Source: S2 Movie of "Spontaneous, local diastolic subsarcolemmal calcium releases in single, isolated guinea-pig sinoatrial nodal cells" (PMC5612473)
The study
The authors isolate single, spontaneously beating pacemaker cells from the sinoatrial node of guinea-pig hearts and image calcium inside them, asking whether these cells produce local calcium releases between beats, and how calcium signals relate to beating rate. Rabbit cells are used for comparison elsewhere in the study.

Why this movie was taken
Line-scan confocal imaging samples only one line of a cell, so a high-speed camera was used to record the whole cell in 2D. This is one guinea-pig cell loaded with the calcium indicator Fluo-4 (shown in grey; brighter when calcium rises), superfused with 1 µM isoproterenol, a β-adrenergic receptor agonist, at about 35°C. The same cell without the drug is in a separate movie. Single panel, 512 x 160 pixels, 63x oil lens. The stated acquisition rate is 100 frames per second; the file appears to repeat frames (501 frames), so its exact timing is unsure. No clock or scale bar is visible in the frames supplied.

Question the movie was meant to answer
How does the calcium signal vary over time and across the cell in the presence of isoproterenol?

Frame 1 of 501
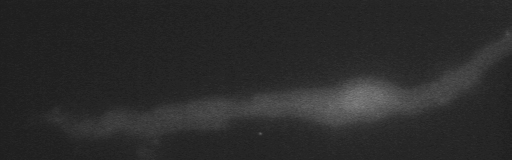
This is a single sinoatrial pacemaker cell, a long, thin, gently bent myocyte that tapers from a thicker central body and fires without any neighbour to drive it. From other work, its membrane drifts toward threshold between beats on funny current, calcium currents and sodium-calcium exchange. L-type channels then open, and the calcium entering triggers ryanodine receptors on the sarcoplasmic reticulum to release more. SERCA and the exchanger clear that calcium before the next beat. In rabbit cells, ryanodine receptors also release small local packets late in diastole, and the exchanger turns these into depolarizing current. Isoproterenol, through cAMP and PKA, should speed pacing, load the store and favour release; whole-cell imaging can test whether local releases precede each beat here.

In this frame the cell is probably in diastole or late in calcium decay: Fluo-4 is dim and smooth along its length, with no spark-like spot or wavefront. The bulge is brighter, but probably because it is thicker and holds the nucleus, so more dye lies in the light path; Fluo-4 brightness alone does not make this a release site. Only a brighter frame to compare with can confirm that this is the resting level.

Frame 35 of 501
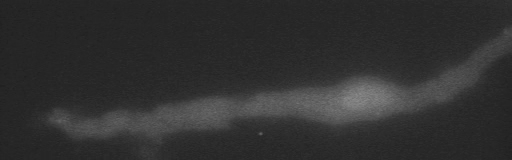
The cell releases calcium locally at the end of diastole, then fires one beat. Fluo-4 keeps dimming until about frame 17. At 18–19 a spot lights the mid-body on the free-tip side of the narrowing, and by 20–21 patches also grow in the neck and around the bulge while the free tip stays dim. These are probably ryanodine receptor clusters opening spontaneously; in rabbit cells, late diastolic releases grow and merge into the next transient (PMC3695077).

The whole cell then brightens between 21 and 24, tip included. This near-synchronous rise fits an action potential opening L-type channels and triggering ryanodine receptors throughout; a slow wave would leave a travelling front. Calcium roughly halves by 29 and is nearly back to diastole by 35. SERCA, probably sped by PKA phosphorylation of phospholamban, and the exchanger would drive the fast decay. Shortening lags calcium: the free tip is drawn in further at 29 than at 24, then relaxes.

The bulge revises my first reading. It is duller than neighbouring cytoplasm at the peak, yet stands out again at 35, probably because nuclear calcium rises and falls late by diffusion. Frame 1 was therefore late decay, and thickness alone does not explain its bright bulge.

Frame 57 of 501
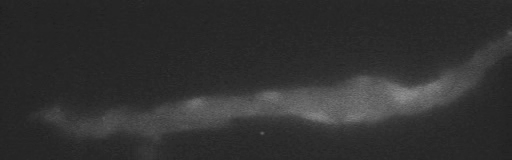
The cell completes diastole and then begins releasing calcium locally. Up to about frame 48, Fluo-4 falls to its lowest level so far and the free tip re-extends as the myofilaments relax. The bulge fades more slowly than the cytoplasm, supporting delayed nuclear calcium clearance.

A small patch appears at the mid-body edge at 49–50 and fades while new spots open at the narrowing and its neighbourhood by 52–53, with the rest of the cell still dim. From 54 a patch where the bulge meets the neck grows and spreads frame by frame, and by 57 several separate patches are bright, mostly at the cell margins, with a weaker rise between them and little at the free tip. These fit ryanodine receptor clusters opening beneath the membrane and recruiting neighbours, where sodium-calcium exchange could turn the calcium into depolarizing current. Isoproterenol probably favours this.

The gradual growth from 54 to 57, over about 30 ms at the stated rate, fits merging local releases better than an abrupt triggered rise, though 57 itself may include the first calcium entry of the next beat. Without voltage, their order suggests but does not prove that local release helps drive firing.

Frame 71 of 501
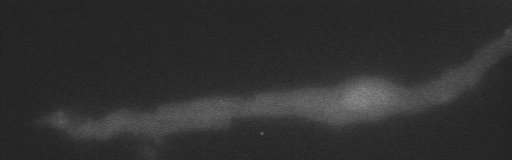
The cell fires its next beat: Fluo-4 goes from scattered patches at 57 to intense brightness along its whole length by 59, including the free tip, where no early release was clear. A calcium wave creeping outward from the patches would be too slow to do this, so an action potential probably opened L-type channels and triggered ryanodine receptors throughout. The switch is abrupt: the patches had grown gradually for several frames, then the rest of the cell joined within one or two. Local release and the triggered transient are therefore probably distinct phases, with the first merging into the second.

Shortening again trails calcium, with the tip drawn in furthest around 62–63 and re-extended by 71. Cytoplasmic calcium falls steeply from 62 to 66, then more slowly, as expected for SERCA and sodium-calcium exchange. The bulge is duller than adjacent cytoplasm at 59 but outshines it from 64, repeating the delay that suggests a nucleus. By 71 no new local release is evident, perhaps because the store is refilling and the receptors are recovering.

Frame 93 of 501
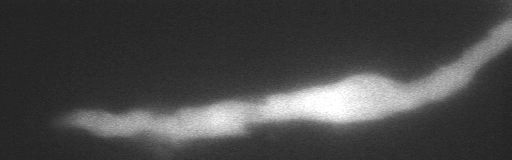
The cell completes another diastole, releases calcium locally, then fires its third beat. Fluo-4 drifts down until about frame 86 as SERCA and the sodium-calcium exchanger finish clearing calcium, and the bulge loses its excess brightness last, again as a nucleus would.

At 87 a small spot opens in the neck beside the bulge. It lengthens and brightens through 88 and 89, when small spots also line the bulge's margins, while the mid-body and free tip remain near their diastolic level. By 90 the edge under the bulge is bright too. This stepwise growth is what neighbouring ryanodine receptor clusters would produce by triggering one another near the membrane. The neck was also active before the second beat, so it may be a favoured site.

Calcium climbs across most of the cell at 91–92, and by 93 it is high throughout and the tip is drawn in, so contraction is under way. So fast a whole-cell rise fits an action potential. Because the neck release began about four frames before it, exchanger current from there could have helped reach threshold, though voltage is unmeasured. Beats recur roughly every 35 frames, suggesting steady pacing.

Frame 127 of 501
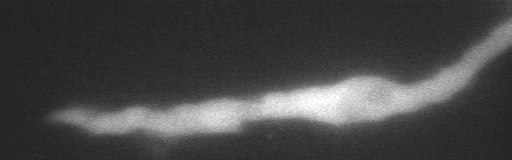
The cell clears its third calcium transient, makes a long-lived local release that spreads, then fires again. Fluo-4 falls steeply to 104 and slowly to a diastolic low around 116, while the free tip re-extends, so SERCA and the sodium-calcium exchanger probably do most of their clearing early.

At 117 a small patch lights the cell's edge under the bulge while everything else stays at the diastolic level. It creeps along that edge toward the neck, brightens strongly at 122–123 and invades the bulge by 124–125, with a second spot opening in the neck from 122. The patch's centre moves at about 130 µm/s, if pixels are 0.25 µm as on a matching camera set-up (PMC5500000). That suits a local calcium wave, in which each ryanodine receptor cluster triggers the next. Its position beneath the membrane could drive inward exchanger current for over 80 ms before firing. The leading site differs from the previous beat's, so release sites vary from beat to beat.

At 126–127 calcium rises throughout, again about 34 frames after the last beat. A duller oval now stands out inside the bulge, ringed by brighter cytoplasm, as expected of a nucleus filling late. The local wave precedes firing, but causation remains unproven without voltage.

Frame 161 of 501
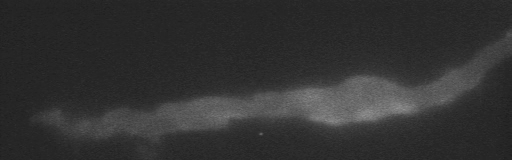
The cell clears its fourth transient, passes through diastole, makes several local releases and is caught at the start of its fifth beat. Fluo-4 falls steeply by 138, then slowly to a low around 150–155. The free tip is drawn in further at 133 than at 127 and has re-extended by 138, so contraction again trails calcium.

A tiny spot flashes on the free-tip side of the narrowing at 148–149 and dies out, showing that an isolated release need not trigger a beat at once. At 154–155 two more appear, one in the far neck and a fainter one at the narrowing. The narrowing spot fades, but the far-neck patch persists, and from 157–158 others grow where the bulge's edge meets the neck and in the neck itself. These are probably ryanodine receptor clusters opening late in diastole, at sites different from the patch that led the fourth beat.

By 161 calcium is rising along most of the cell, strongest along the membrane beneath the bulge and into the neck, where those releases were already spreading, while the tip remains extended. This broad rise is probably the early upstroke added to the merging local releases. Because 161 is less advanced than 127, this cycle is slightly longer than the last.

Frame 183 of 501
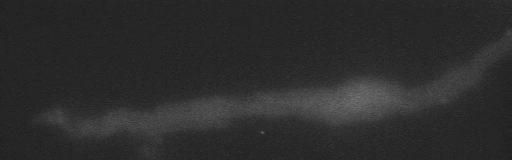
The cell completes its fifth beat and returns to quiet diastole. The membrane-weighted rise at 161 becomes intense Fluo-4 brightness along the whole cell by 165, which supports reading 161 as the early upstroke of an action potential–triggered transient. Calcium drops steeply from 165 to 172, then only creeps down to 183. This two-speed decay again fits SERCA and the sodium-calcium exchanger working fastest while calcium is high.

The free tip is drawn in at 165, still short at 168 when calcium has already fallen, and re-extended by 176, so the myofilaments relax after calcium does. During shortening the mid-body narrowing is a dimmer band, probably because it is thin or stretched between contracting segments, though weaker release there is possible.

Near the peak the cytoplasm on the mid-body side of the bulge is brightest; the nuclear region takes over as that cytoplasm dims and stays brightest to 183, as a slowly clearing nucleus would. No local release appears by 183: the tip's small bright spot persists unchanged, so it is probably structural. Early diastole is quiet again, consistent with ryanodine receptors recovering and the store refilling.

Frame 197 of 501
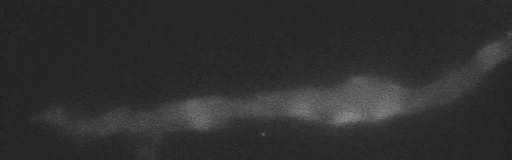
The cell finishes diastole and makes its clearest local calcium release so far on the free-tip side of the narrowing. Fluo-4 drifts down to about frame 190 as SERCA and the sodium-calcium exchanger finish clearing calcium. At 191 a patch lights the mid-body, in the region of the brief spot at 148–149, and by 192 it is plain while most of the cell stays diastolic. It persists and brightens to 195, its centre moving toward the tip by a few micrometres at most, so neighbouring ryanodine receptor clusters probably recruit one another in a short wavelet.

A fainter patch sits where the bulge's edge meets the neck from 191–192, and another appears in the far neck at 195. By 196–197 both are bright and new patches line the bulge's margins and adjoining mid-body, too far apart for the first wavelet to have reached them. Because they emerge over several frames while the tip stays dim and extended, they are probably independent late diastolic releases adding up. The mid-body release precedes this broader activation, so exchanger current from it could help depolarize the membrane, though voltage is unmeasured.

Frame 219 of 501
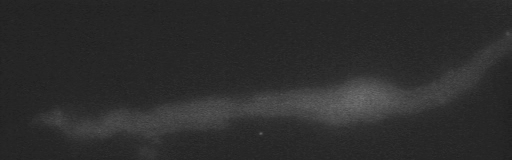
The cell fires its sixth beat and returns to quiet diastole. Fluo-4 goes from scattered patches at 197 to intense brightness everywhere by 201, including the free tip, which had shown no release. As after frame 57, this outpaces any wave spreading from the patches, so an action potential probably triggered release throughout, overtaking local releases that had been building for several frames. The mid-body region that released at 191–197 still joins the full transient, so its earlier release did not visibly exhaust the local store.

The tip is drawn in furthest around 203–204, after calcium has begun falling, and re-extends by 212. The narrowing is thin and dim during shortening but blends in again afterward, favouring geometry over weak release. Calcium drops steeply to 208, then slowly as SERCA and the exchanger finish clearing it; the bulge lags again. No local release appears by 219, repeating the quiet early diastole seen before.

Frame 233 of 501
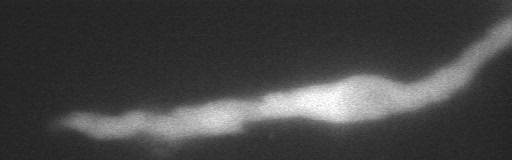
The cell completes diastole, releases calcium locally at two places it has used before, then fires its seventh beat. Fluo-4 fades to a low around 224–226. At 227–228 a patch opens at the edge under the bulge, with a fainter one on the free-tip side of the narrowing. The edge patch brightens and spreads through 229–230 into the bulge, while the neck begins to rise and the tip stays dim and extended. These sites resemble those that led the sixth and fourth beats, so the cell probably draws on a limited set of excitable ryanodine receptor clusters, in changing combinations.

By 233 calcium is high throughout and the tip is drawn in, so an action potential has probably fired. Frame 231 probably includes its early upstroke, but the edge release was already growing for about three frames before that. The duller oval in the bulge reappears, again fitting a late-filling nucleus. The interval, about 33 frames, suggests pacing stays near its earlier rate.

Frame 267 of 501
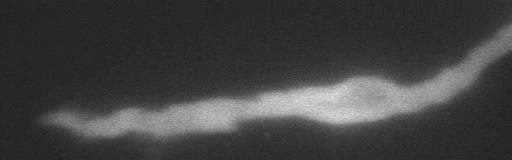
The cell clears its seventh transient, rests through diastole, makes a short burst of local releases and fires its eighth beat. Fluo-4 falls steeply from 233 to 244, then creeps to its low around 260. The bulge again dims last, as a slowly clearing nucleus would.

At 261–262 only faint specks appear at the bulge's margin and near the narrowing. By 263–264 separate patches lie across the bulge, where its edge meets the neck, and on the free-tip side of the narrowing; they grow through 265 while the tip stays dim. These are familiar places, again suggesting a limited set of excitable ryanodine receptor clusters. Their lead is short, about three frames or 30 ms at the stated rate, so the time between first clear release and firing is not fixed.

By 267 the cytoplasm is bright from neck to free tip, with the duller, late-filling nucleus sharply ringed. So fast and even a rise again fits an action potential triggering release throughout. The tip has barely begun to draw in, so calcium is high before the myofilaments shorten much. The narrowing is almost as bright as its neighbours now but was a dim band while shortened at 239, further favouring geometry over weak release. Because 267 is at an earlier phase than 233, this cycle ran slightly over 34 frames.

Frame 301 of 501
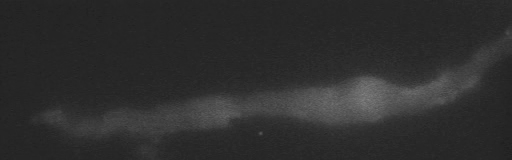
The cell clears its eighth transient, passes through a quiet diastole and then releases calcium at a growing number of places. Fluo-4 falls steeply to 278 and slowly to a low near 295. The free tip is drawn in well at 273 and then re-extends as the myofilaments relax.

The first site is small and isolated: a spot where the bulge's edge meets the neck, faint from about 294 and clear by 297. Others join around the bulge by 299. By 301 calcium has risen modestly beside the narrowing on the free-tip side, across the bulge and along the neck margins, while the tip stays dim and extended. The mid-body site lies in the same region as those of 192 and 228, supporting a limited set of excitable ryanodine receptor clusters. The band across the bulge overlies the nuclear region, but probably comes from sarcoplasmic reticulum above or below it, since the nucleus has been filling late.

This build-up over several frames fits local releases recruiting and adding to one another late in diastole, with the beat now due; 301 may also contain the first calcium entry of the upstroke. This cycle is again slightly over 34 frames, so beat intervals vary a little.

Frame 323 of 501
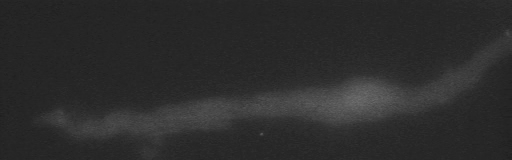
The cell fires its ninth beat and settles into another quiet early diastole. The modest, multi-site rise at 301 becomes intense Fluo-4 brightness from neck to free tip by 305. An action potential has therefore probably opened L-type channels and triggered ryanodine receptors throughout. The takeover within one or two frames contrasts with the slower growth of the sites before 301, so late diastolic releases were probably merging into this upstroke.

Calcium is still high at 308, when the tip is drawn in furthest, then falls steeply by 312 and only creeps down to 323, again fitting SERCA and the sodium-calcium exchanger clearing fastest while calcium is high. The tip has re-extended by about 319. The narrowing is a dim band only during shortening, as before, and the nuclear region outshines the cytoplasm from 312.

No local release appears by 323, even at the mid-body and neck sites active at 301, consistent with receptors still recovering and the store refilling.

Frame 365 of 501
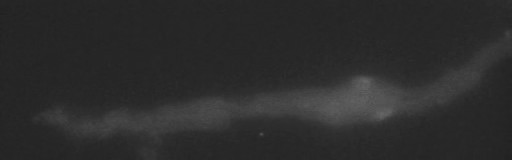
The cell releases calcium locally and fires its tenth beat, clears it, and makes two separate local releases before the next. At 329–330 Fluo-4 is low except for a soft patch on the bulge's margin, opposite the edge that led the fourth beat. It grows and spreads across the bulge through 331–334, with smaller spots in the neck and mid-body, before the whole cell rises at 335–336. This is late diastolic release developing over about five frames. By 337 calcium is intense throughout and the free tip is drawn in, so an action potential has probably fired. The cytoplasm dims sharply by 344, while the nuclear region again clears last. By 358 the cell is quiet and re-extended.

At 364–365 two compact spots flank the bulge: one near the 330 site, the other at the opposite edge where the bulge meets the neck. The rest stays diastolic, favouring two independent ryanodine receptor clusters near the membrane over a broad upstroke. The reuse of the first site supports a limited set of excitable clusters. Exchanger current from both could speed depolarization as the next beat comes due, but voltage is unmeasured.

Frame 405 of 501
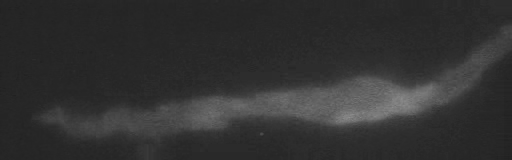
The cell fires its eleventh beat, rests, and releases calcium locally again before starting its twelfth. The two spots at 365 brighten, expand and merge across the bulge by 368 while the mid-body and tip stay low; the whole cell then rises at 369–370. Local release therefore grew for about five frames before an action potential–triggered transient, though this does not prove that it caused it. The free tip is drawn in at 372 and still short at 378, when calcium has already fallen well below its peak. It is nearly re-extended by 385, and the nuclear region again clears last.

Calcium then creeps to a low near 396–398. At 397–398 a small spot flashes at the mid-body edge on the free-tip side of the narrowing and fades, like the one that opened the second beat's local activity. From 400 new patches open on both sides of the bulge and grow, most strongly where it meets the neck. By 405 calcium has risen through the bulge and mid-body, strongest along the edge under the bulge, in the neck and beside the narrowing, while the tip is still dim and extended. This is probably the early upstroke building on those local releases. Similar phases recur about every 35 frames, so pacing is steady although release sites vary.

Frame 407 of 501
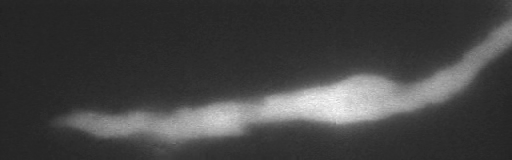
The cell turns the uneven start at 405 into its full twelfth beat. By 406 Fluo-4 is up along the whole length, including the free tip, which was dim one frame earlier. Calcium waves in other cardiac cells travel roughly 100 µm/s, about 1–2 µm in a 10–20 ms step, so a wave from the mid-body could not have lit the tip. This supports 405 as the early upstroke of an action potential, with L-type channels triggering ryanodine receptors throughout.

By 407 calcium climbs further, most strongly in the bulge and adjoining cytoplasm, where greater thickness probably adds signal. The edge under the bulge keeps its lead at 406, but the neck does not, so early release does not fix where calcium later peaks.

The tip barely moves by 406, then draws in clearly by 407, as myofilaments respond after calcium. The narrowing dims only with this shortening, again favouring geometry. The nuclear oval is duller at 406 and less distinct by 407, probably as calcium diffuses in and cytoplasm above and below brightens.

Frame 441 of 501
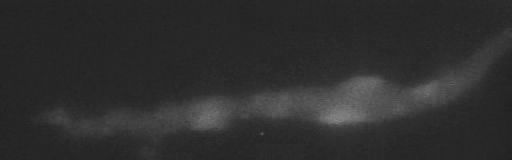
The cell clears its twelfth transient, rests, and then releases calcium at several separate sites as the next beat comes due. Fluo-4 falls steeply from 407 to 418 and slowly to a low near 435. The free tip is still drawn in at 413 but re-extended by 418. The oval in the bulge, duller than its surroundings at 406, is sharply brighter at 413, the strongest sign yet that a nucleus fills and empties late.

From 438–439 small patches open at the edge under the bulge, its opposite margin and the free-tip side of the narrowing, and they grow with each frame. At 441 calcium is up at all of these and in the neck, all sites used before, with a weaker patch nearer the bulge. Dim cytoplasm separates most of them, so one wave did not link them. A shared cue probably aligns them: store refilling and receptor recovery since the last beat, or early L-type openings as the membrane depolarizes. Their growth over about three frames while the tip stays dim favours synchronized late diastolic release, though without voltage the start of the action potential cannot be placed.

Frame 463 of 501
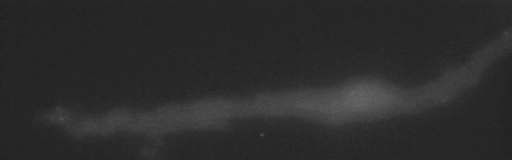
The cell fires its thirteenth beat and returns to quiet early diastole. The separate patches at 441 give way to intense Fluo-4 brightness from neck to free tip by 445, so an action potential probably triggered ryanodine receptors throughout. At 442 the tip and dim gaps have begun to rise together while the edge under the bulge still leads, so the triggered rise probably begins about there, with the late diastolic releases of 438–441 merging into it.

At 445 calcium peaks in the cytoplasm on the mid-body side of the bulge rather than at the edge patch, again separating early release from the later peak. The tip is drawn in slightly further at 448, when calcium is already falling, and nearly re-extends by 456. Calcium drops steeply to 452, then creeps down to 463. The nuclear region matches adjacent cytoplasm at 448 and outshines it from 452, repeating its lag. All the sites active at 441 are now silent, consistent with receptor recovery and store refilling before the next release.

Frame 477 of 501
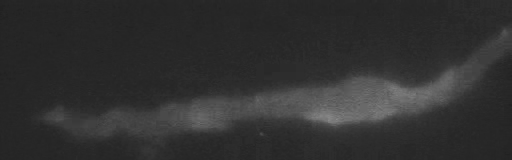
The cell finishes diastole, makes local releases near the narrowing and in the neck, and is caught starting its fourteenth beat. Fluo-4 creeps down to a low around 470–472, and the nuclear region loses most of its excess brightness. A compact spot appears beside the narrowing at 470, fades and spreads slightly over the next two or three frames, and does not set off a beat at once: probably a small, self-terminating opening of a ryanodine receptor cluster.

From 473 a patch opens at the neck, lengthens and brightens through 474–476, and by 475 a much weaker rise has begun along the bulge's edge, while mid-body and tip stay near the diastolic level. Neighbouring receptor clusters are probably recruiting one another beneath the membrane, where sodium-calcium exchange could add depolarizing current.

By 477 calcium is up through bulge and neck, strongest at the edge under the bulge and also raised beside the narrowing, too far for the neck release to have spread there. The tip remains dim and extended, so this is probably the early upstroke merging with local releases. It falls 36 frames after 441, as 441 did after 405: timing repeats more closely than the leading site.

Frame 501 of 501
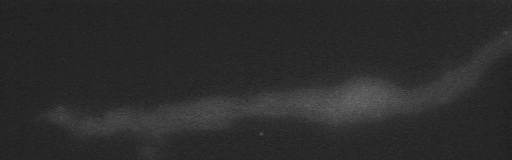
The cell fires its fourteenth beat and ends the movie in quiet diastole. The uneven rise at 477 becomes intense Fluo-4 brightness from neck to free tip by 481, supporting 477 as the early upstroke of an action potential-triggered transient. The neck, the strongest early release site at 473–476, is dimmer than the bulge at 481, so the leading site again does not set the later peak.

The tip stays partly drawn in at 485, although calcium has dropped steeply, and re-extends by 493. SERCA and the sodium-calcium exchanger then clear the remainder slowly, with the nuclear region fading last.

No local release appears by 501. The next beat is due around 511–513, and earlier local releases mostly came in the last 10 frames or so before a beat, so this silence is expected. Across the movie, regular whole-cell transients contrast with variable late diastolic releases from recurring sites, which came before every beat. Their causal role, and isoproterenol's contribution, need voltage and drug-free comparisons.

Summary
This isolated pacemaker cell fires 14 whole-cell calcium transients, the first peaking near frame 24 and the last near 480. They recur every 33–37 frames (mean 35.0). Every frame in the file differs from its neighbours, so at the stated 100 frames per second the interval is about 0.35 s, or roughly 170 beats per minute.

Early diastole is almost silent. Then, before all 14 beats, local patches appear at the cell margins or mid-body, first clear about 3–9 frames (30–90 ms) before the transient's half-rise. Some flash and die (148–149, 397–398, 470); others grow, creep and merge (117–125, 191–197, 329–334, 364–368, 473–476), probably as ryanodine receptor clusters recruit one another. In other work, the exchanger turns such release into depolarizing current, and the releases merge into the next transient (PMC3695077).

The rest of the cell, including the free tip, then lights within one or two frames, too fast for a calcium wave. An action potential therefore probably opens L-type channels and triggers ryanodine receptors throughout. The free tip shortens after calcium rises. Fluo-4 falls steeply and later slowly, as expected if SERCA and the sodium-calcium exchanger clear calcium. Peaks shrink by about a fifth over the movie, probably from dye bleaching. The movie ends in quiet diastole at 501.

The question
The movie answers this largely. Over time, calcium is strongly periodic: whole-cell transients (127, 233) alternate with a low diastolic level (501). Across the cell, it is non-uniform late in diastole and during the upstroke: isolated patches at 121, 192–195 and 365 grow over several frames, and 405 is brighter at the bulge's edge, in the neck and beside the narrowing while the tip stays dim. By the peak the whole cell is engaged, though still unevenly.

Frames such as 57, 301 and 441 show patches that had already been growing for three or more frames, so they are mainly late diastolic release, perhaps with the first triggered calcium. Without voltage, the movie cannot place the action potential or show that local release drives firing. In the drug-free movie of the same cell, transients recur about every 48 frames (about 124 per minute) and local releases also precede the beats. The cell therefore beats about 40% faster with isoproterenol, but does not need the drug to make local releases.

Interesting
1. Local releases recur at a few sites: the edge under the bulge, its opposite margin, the neck and beside the narrowing. No clear early release arises in the tip. Excitable ryanodine receptor clusters may be concentrated there. Moderately sure; map releases over hundreds of beats, then immunostain the same cell for ryanodine receptors and the exchanger.

2. Beat intervals vary by only about 3–4%, although the leading sites change and the first clear release leads the upstroke by anything from 3 to 9 frames. Timing may therefore depend on membrane currents and the sum of many small releases rather than on the first site; in rabbit cells the average release timing in a cycle predicts its length (PMC3695077). Moderately sure, as small or out-of-focus releases could be missed; image faster with simultaneous voltage recording, then apply ryanodine or block funny current.

3. An oval in the bulge is dull early in transients (127, 406) and outshines the cytoplasm late (413). It is probably a nucleus receiving a delayed calcium signal each beat by diffusion, as in rat ventricular cells (PMC6373492), which might influence transcription. Fairly sure of the lag, less of its role; use a nuclear dye and a nucleus-targeted calcium sensor.

